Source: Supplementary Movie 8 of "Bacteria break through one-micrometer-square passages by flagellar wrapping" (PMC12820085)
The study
The authors built a silicone (PDMS) microfluidic device with straight, parallel open channels about 1 µm wide and deep, imitating a narrow gut passage in the bean bug Riptortus pedestris. They film how different flagellated bacteria behave in it.

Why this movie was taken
It is one of a set comparing species closely related to the bug's symbiont, Caballeronia insecticola. Here the species is Burkholderia anthina, which has polar flagella. A drop of cells in growth medium with about 0.4-0.5% methylcellulose (to raise viscosity) was covered with the device, so cells were trapped in the channels at random rather than entering from the ends; cells were observed within 20 min. Phase-contrast microscopy, no fluorescent marker; flagella are not labelled. Single panel, 300 × 300 µm, channels running horizontally. The printed clock runs from 0.0 to 24.8 s over 125 frames (about 0.2 s apart). Scale bar 20 µm.

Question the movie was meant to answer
How do B. anthina cells behave in the narrow channels, and do they change position along them?

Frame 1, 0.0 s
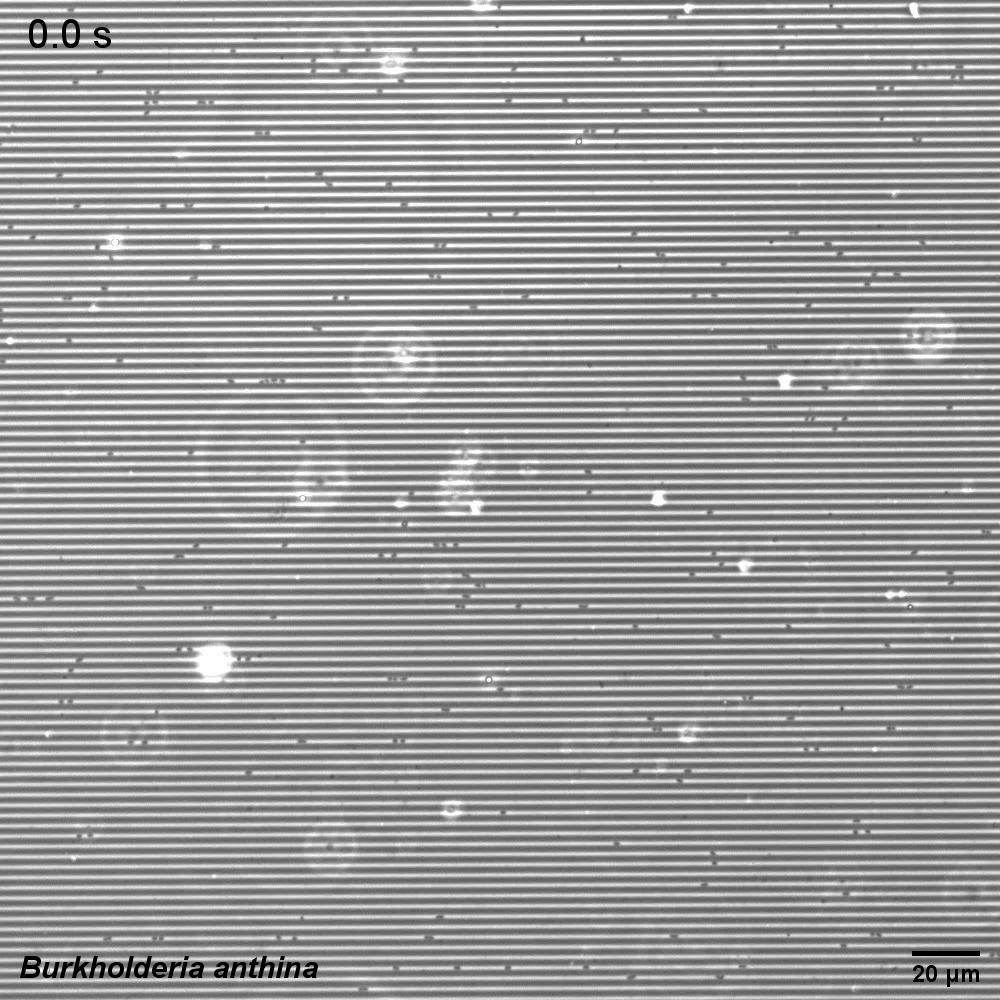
*Burkholderia anthina* is a rod-shaped bacterium that swims by rotating helical flagella at its pole. Each flagellum is turned by an ion-driven rotary motor in the envelope, and a polar bundle normally pushes the body forward, or pulls it when rotation reverses. In a channel barely wider than the cell, the rod can hardly turn, so travel is reduced to forward or backward along one axis. Nearby walls add drag and leave little room for a filament to sweep, while methylcellulose thickens the medium. In the related bug symbiont *Caballeronia insecticola*, flagella can wrap around the body and drive it like a screw. Whether *B. anthina* can progress in such a passage is what the film probes.

At the start, many phase-dark rods, roughly 2–3 µm long, are scattered across the array, mostly lined up with the channels. This scatter fits random trapping when the device was laid down, so position says nothing about how far a cell has swum. Most are single; some lie end to end as pairs or short rows, which could be recent sisters or cells caught together. One frame cannot separate swimming cells from stalled, stuck or dead ones, and the flagella are invisible, so motor activity must be inferred from displacement beyond passive jiggling or shared flow.

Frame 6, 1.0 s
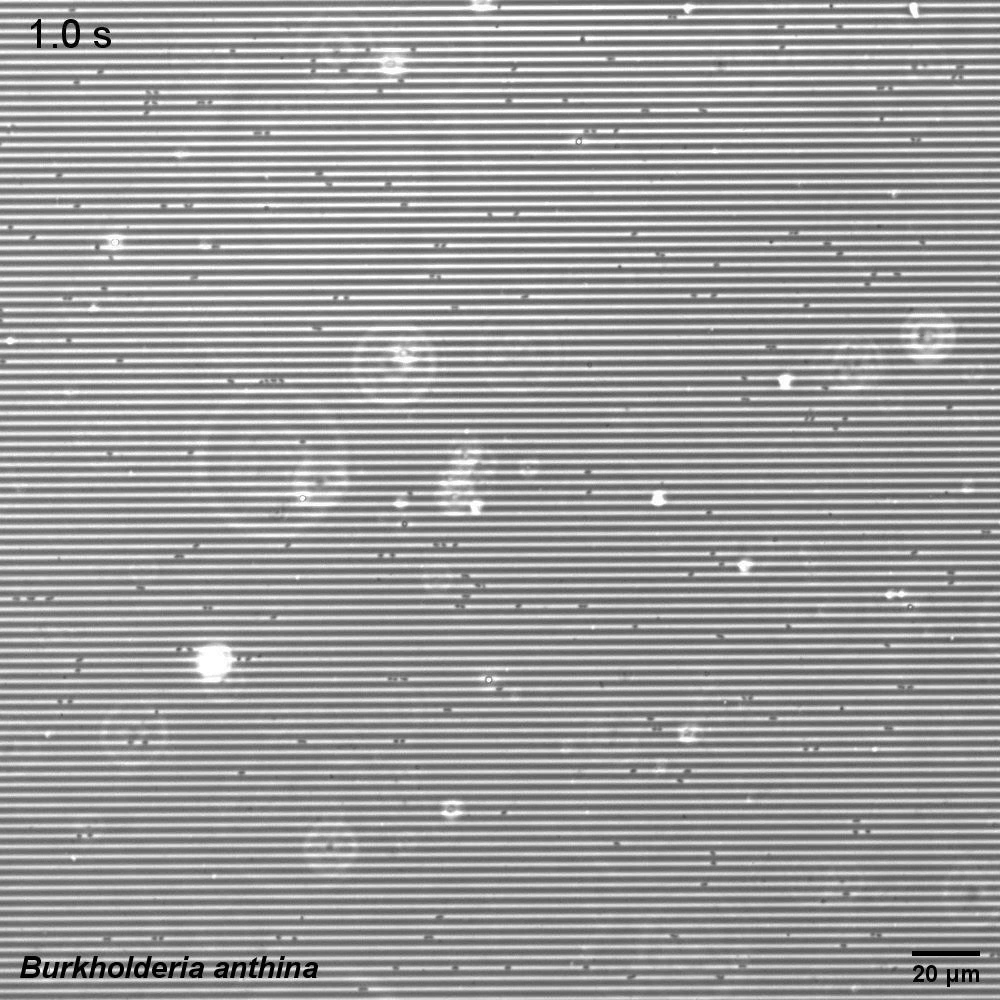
A small minority of *B. anthina* cells are driving themselves along their channels, while most hold position. In the upper-middle part of the array, one rod sprints about 8 µm, roughly three body lengths, in the first 0.6 s, then backs up by about 2.5 µm before the second is over. The body has no room to turn, so this is probably a motor reversal: in *Pseudomonas putida*, a polar bundle that changes its sense of rotation switches between pushing and pulling (PMC5711944). A second rod, in the lower right, slides about 5 µm in the direction of that sprint. A few others shift 2–3 µm, some of them the opposite way, such as the rod beside a near-stationary neighbour left of the large bright particle. Brownian motion of a rod in thickened medium should give well under a micrometre in this time, and mixed directions amid still neighbours argue against a shared flow. The longer runs are therefore probably flagellum-driven, so confinement does not stop every cell.

The majority show no net travel. Their motors could be off, stalled, or turning without useful thrust because the filaments are hindered by the walls, or the bodies may be wedged or stuck. One second cannot separate these possibilities, or tell whether the moving cells push, pull or wrap their flagella.

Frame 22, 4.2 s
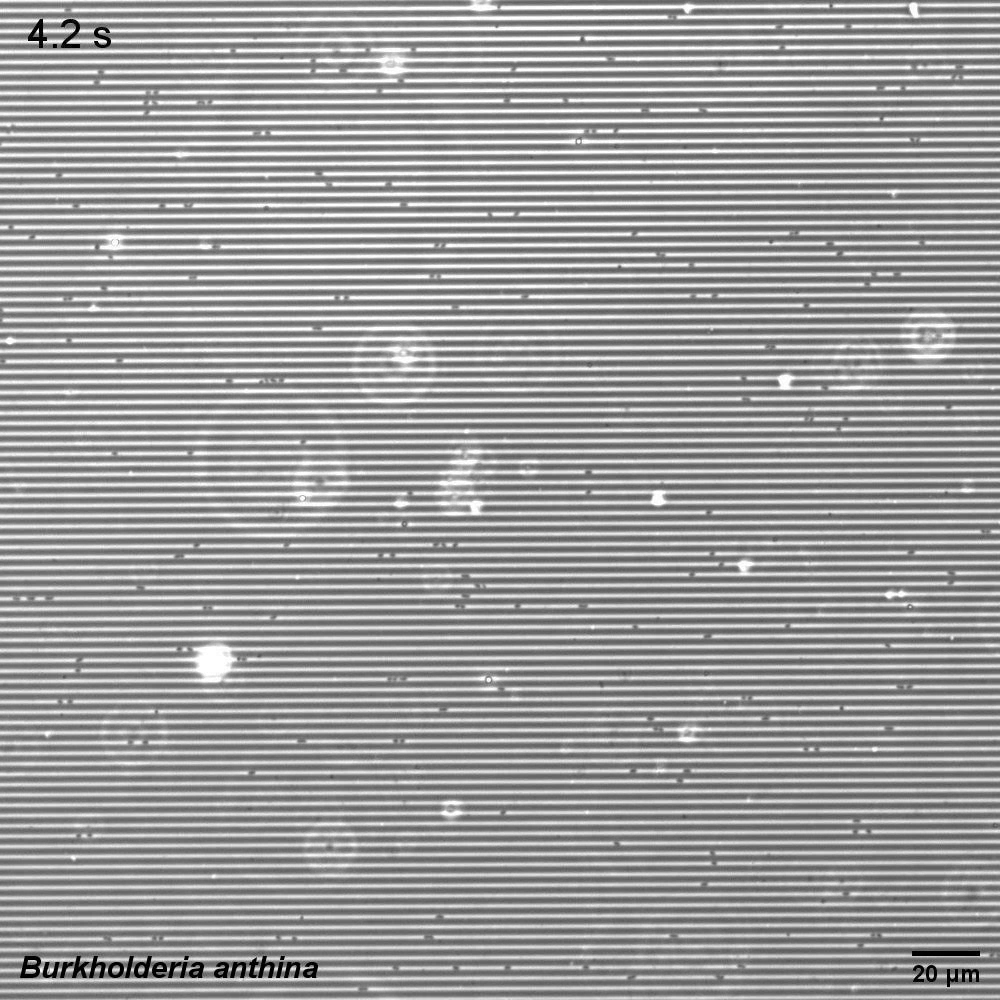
Several active *B. anthina* cells now run out and back, so reversal, rather than a single heading, marks the motile minority; most others stay within about 1 µm of where they were. In the upper left, a rod advances about 8 µm at 5–6 µm/s, then backs up some 3 µm without its body turning. In the upper right, one rod leaves a still channel-mate by several micrometres and starts to return, while another covers 5–6 µm, backs up about 3 µm and sets off again, ending 7–8 µm along. Near the top, a rod leaves its neighbours, travels 5 µm and is back within 1.6 s. The sprinter of the first second shuttles a few micrometres each way and then stops.

Such quick switching would suit a polar motor changing its sense of rotation, the push-pull cycle known from other polar swimmers, though the filaments are unseen. Not every run reverses: near the lower right corner a rod travels about 7 µm one way in 1.6 s and then nearly stops.

Opposed travel beside stationary cells again argues against bulk flow. Because outward and return runs cancel, net shifts understate how hard these motors work. The still majority may include cells with active motors, but whether their flagella turn remains hidden.

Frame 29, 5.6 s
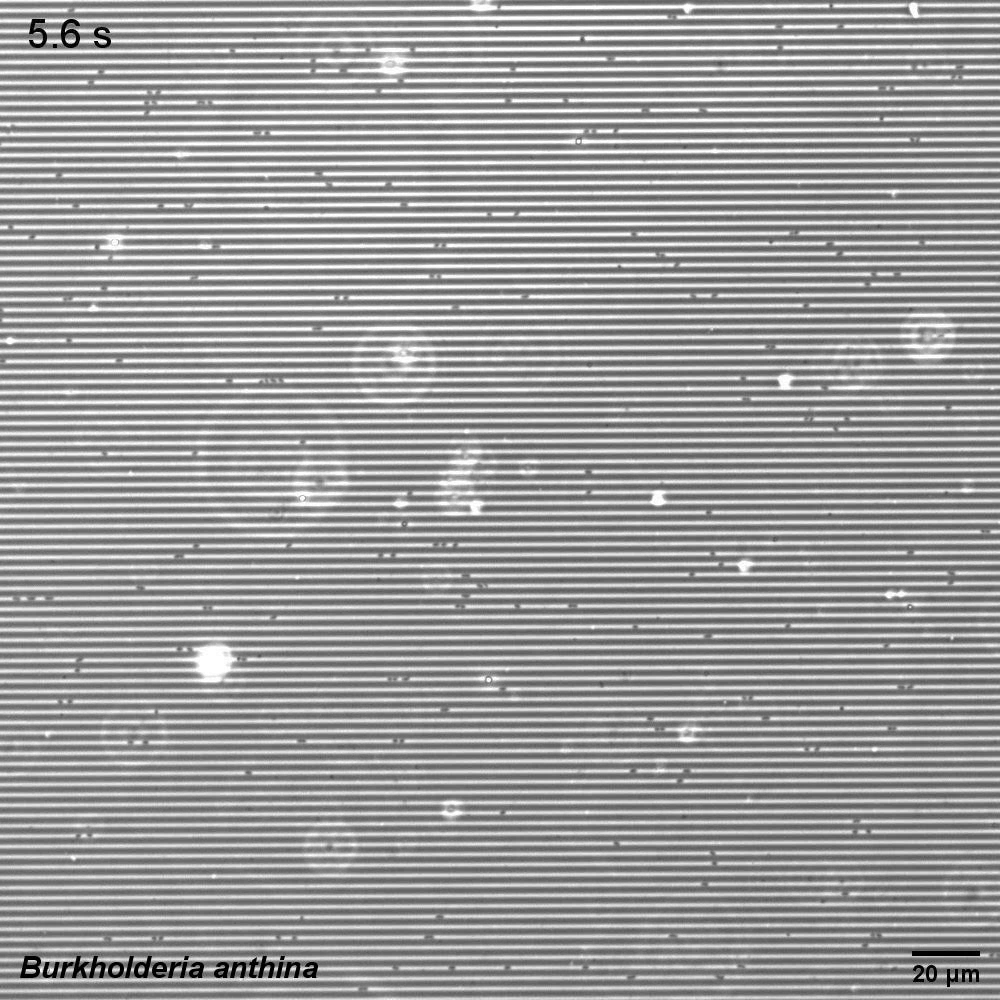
A few *B. anthina* rods keep making separate advances while nearly all the others stay in place. In 1.4 s, a rod in the upper right moves about 4 µm along its channel, past a fixed neighbour in the channel beside it. Its progress is spread over several frames, averaging roughly 3 µm/s. Another rod, right of centre, had been still and now lurches more than 4 µm in 0.6 s, slips partly back, and ends about 3 µm along. Farther to the upper right, the rod that had set off from its channel-mate completes its return, backing up about 3.5 µm.

The most informative cells share one channel at left: one travels about 3 µm, giving back an earlier shorter advance, while another, some 22 µm away, shifts about 1 µm the opposite way, so they draw apart. A single stream along the channel could not easily carry them both, which strengthens the case for each cell's own flagellar thrust, although the smaller shift is less certain.

Both sudden starts and changes of direction are therefore within reach of a confined cell. Near-wall drag or partly hindered filaments could set the pace, but with no unconfined cells here, slowing by the channel cannot be shown.

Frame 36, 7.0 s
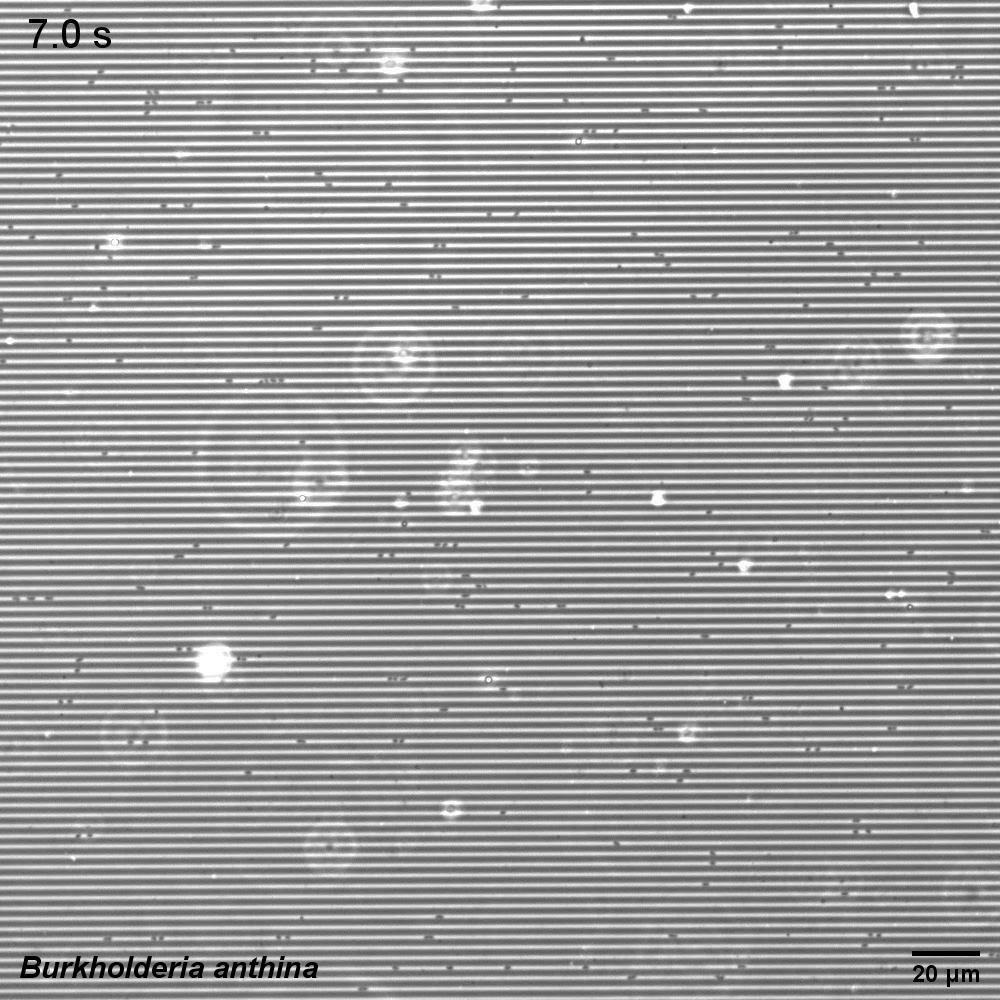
Runs by individual *B. anthina* rods are ending while their neighbours hold still, so motility here comes in spells of seconds. The rod right of centre slides another 3 µm or so the same way as before, at about 4 µm/s, then stops within the first second; a cell roughly 13 µm ahead of it in the same channel stays fixed. The upper-right rod also keeps its heading for about 3 µm, slowing steadily until it comes to rest near its still neighbour. At the far right, a rod beside the ringed particle advances nearly 4 µm the opposite way.

A thrust that falls off before a stop, with no change of heading, could mean a motor winding down, rising wall contact or a filament being caught; the flagella themselves remain unseen. In the left channel where two cells drew apart, neither now moves. No rod I can follow clearly reverses in this interval, and the majority still make no net progress.

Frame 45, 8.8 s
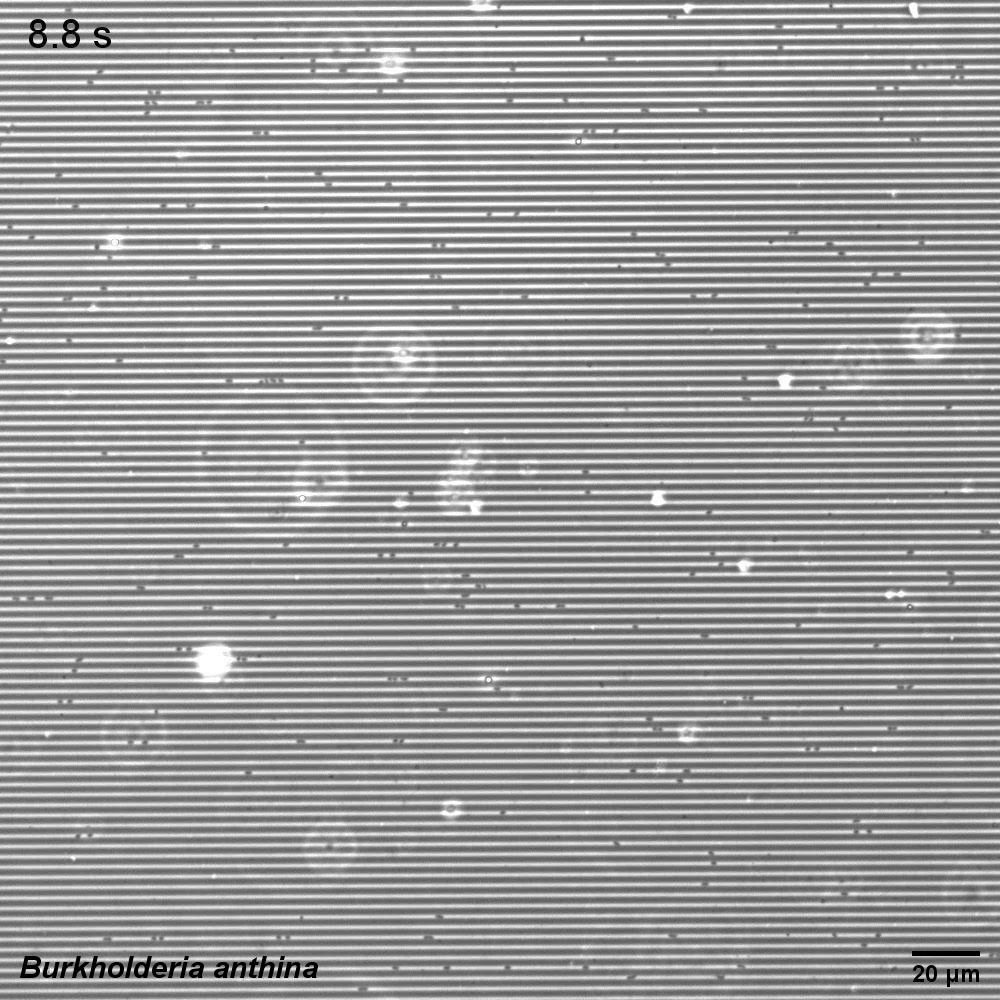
One *B. anthina* cell makes a long fast run while most stay put, so a confined rod can generate strong thrust from a standstill. Near the lower right corner, a rod that had been sitting against a channel-mate backs away by about 12 µm in 1.6 s, roughly 8 µm/s or four to five body lengths, and begins to return at the very end. Its former neighbour does not move, nor does the cell in the next channel, so no flow carried it.

Other travel is slower. In the left channel where two cells drew apart, one rod moves on by nearly 3 µm, gradually rather than in one jump, while its partner holds still. In the lower right, rods in two separate channels travel 2–3 µm in opposite directions, again pointing to individual motors. The upper-right rod that had been slowing now stays at rest.

Slow, continuous creep would suit a flagellum turning against high wall drag, or one whose sweep is partly blocked, and the fast retreat a filament that turns freely. Nothing here shows whether the still cells' motors are off or merely failing to make thrust.

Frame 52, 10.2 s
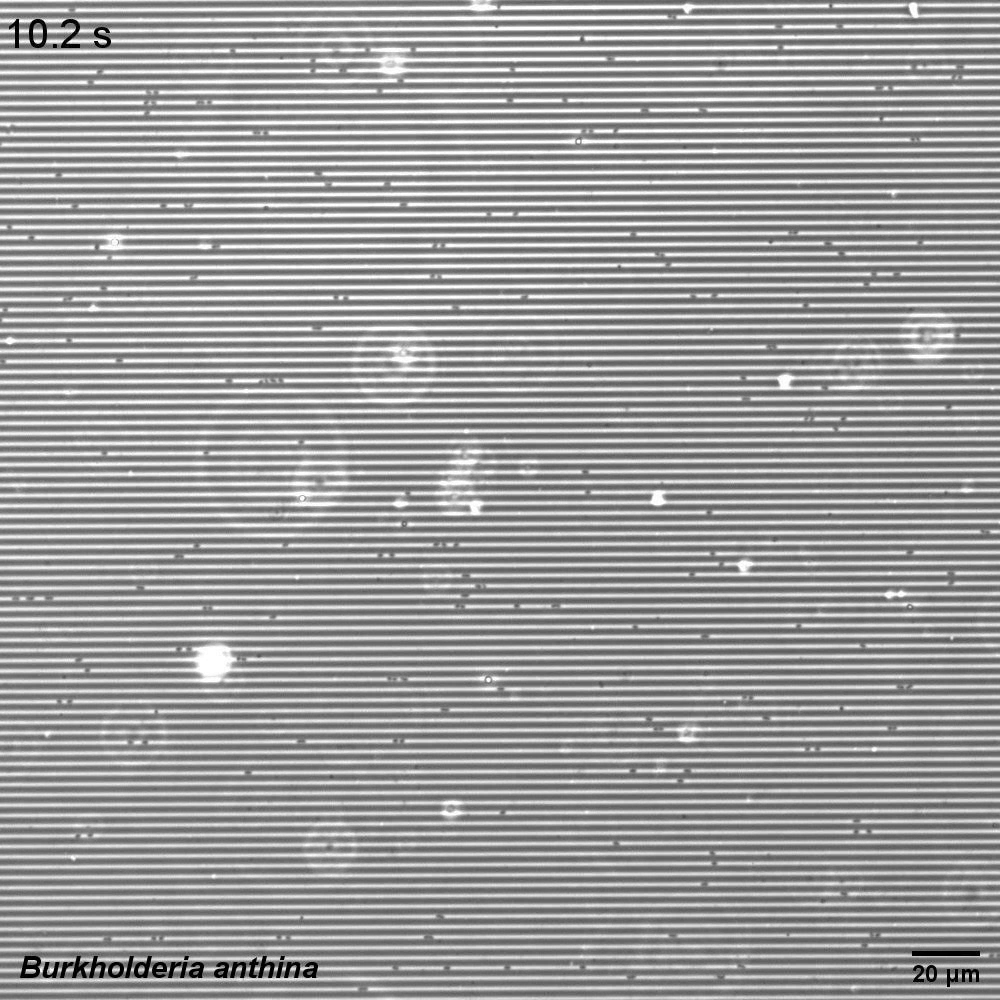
The *B. anthina* rod that had run out from its channel-mate near the lower right corner now reverses and returns, so a confined cell can back along the whole path it has just taken. It covers about 12 µm in 1.4 s, close to its outward speed of 8 µm/s, and stops against the same neighbour it left. Equal speed both ways with no turn of the body would suit a polar bundle switching its sense of rotation, although the filament is unseen. The neighbour may simply block it.

Left of the large bright particle, a rod slides about 3.5 µm toward it while its neighbour in the next channel stays fixed. It barely moves at first and covers most of the distance in the second half of the interval, which would fit a motor that resumes driving, or wall contact that eases. In the lower right, another rod travels about 4 µm the opposite way in two quick steps. Several other rods shift only about 1 µm, which jiggling could explain.

Thrust in these channels can therefore be regained after a near-stop, so cells that look still for a second or two need not be permanently wedged or inactive.

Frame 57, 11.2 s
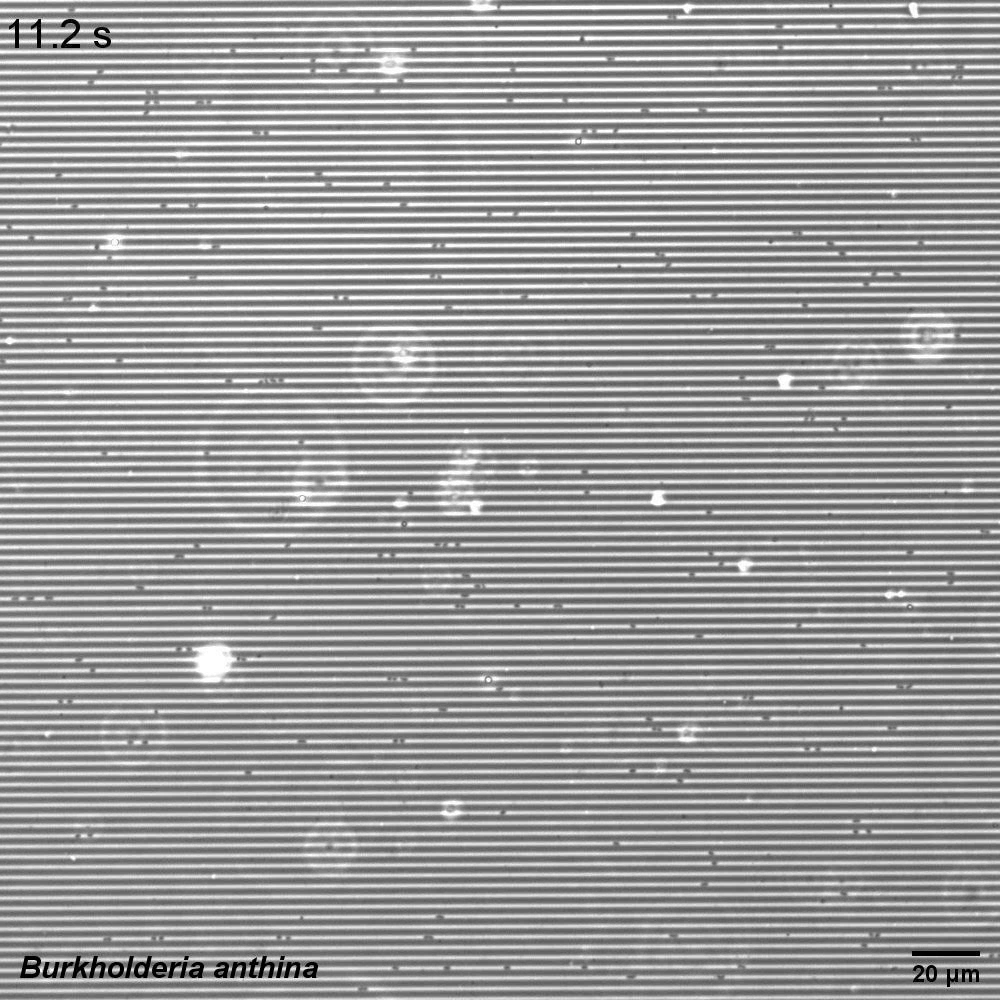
A *B. anthina* cell that had been motionless for about 7 s starts to drive again, so long stillness in a channel need not mean a wedged or dead cell. It is the rod in the upper middle, just left of centre, which had sprinted and shuttled in the opening seconds; it now covers about 2 µm in a slow, even creep. The rod left of the large bright particle continues toward it by about 1.5 µm in one second, while the cell in the next channel stays fixed. Its earlier run has therefore slowed rather than ended. A lower-right rod moves about 1.5 µm in the same direction as the upper-middle cell.

Steady headings over one second would suit motors turning in one sense against high drag, since jiggling has no preferred direction. Because several cells have already backed up, a heading probably reports the motor's current sense of rotation as well as which way the flagellated pole faced when the cell was trapped. Shifts of about 1 µm or less elsewhere remain ambiguous, and no rod I can follow clearly reverses in this interval. Even the clearest movers cover at most about one body length.

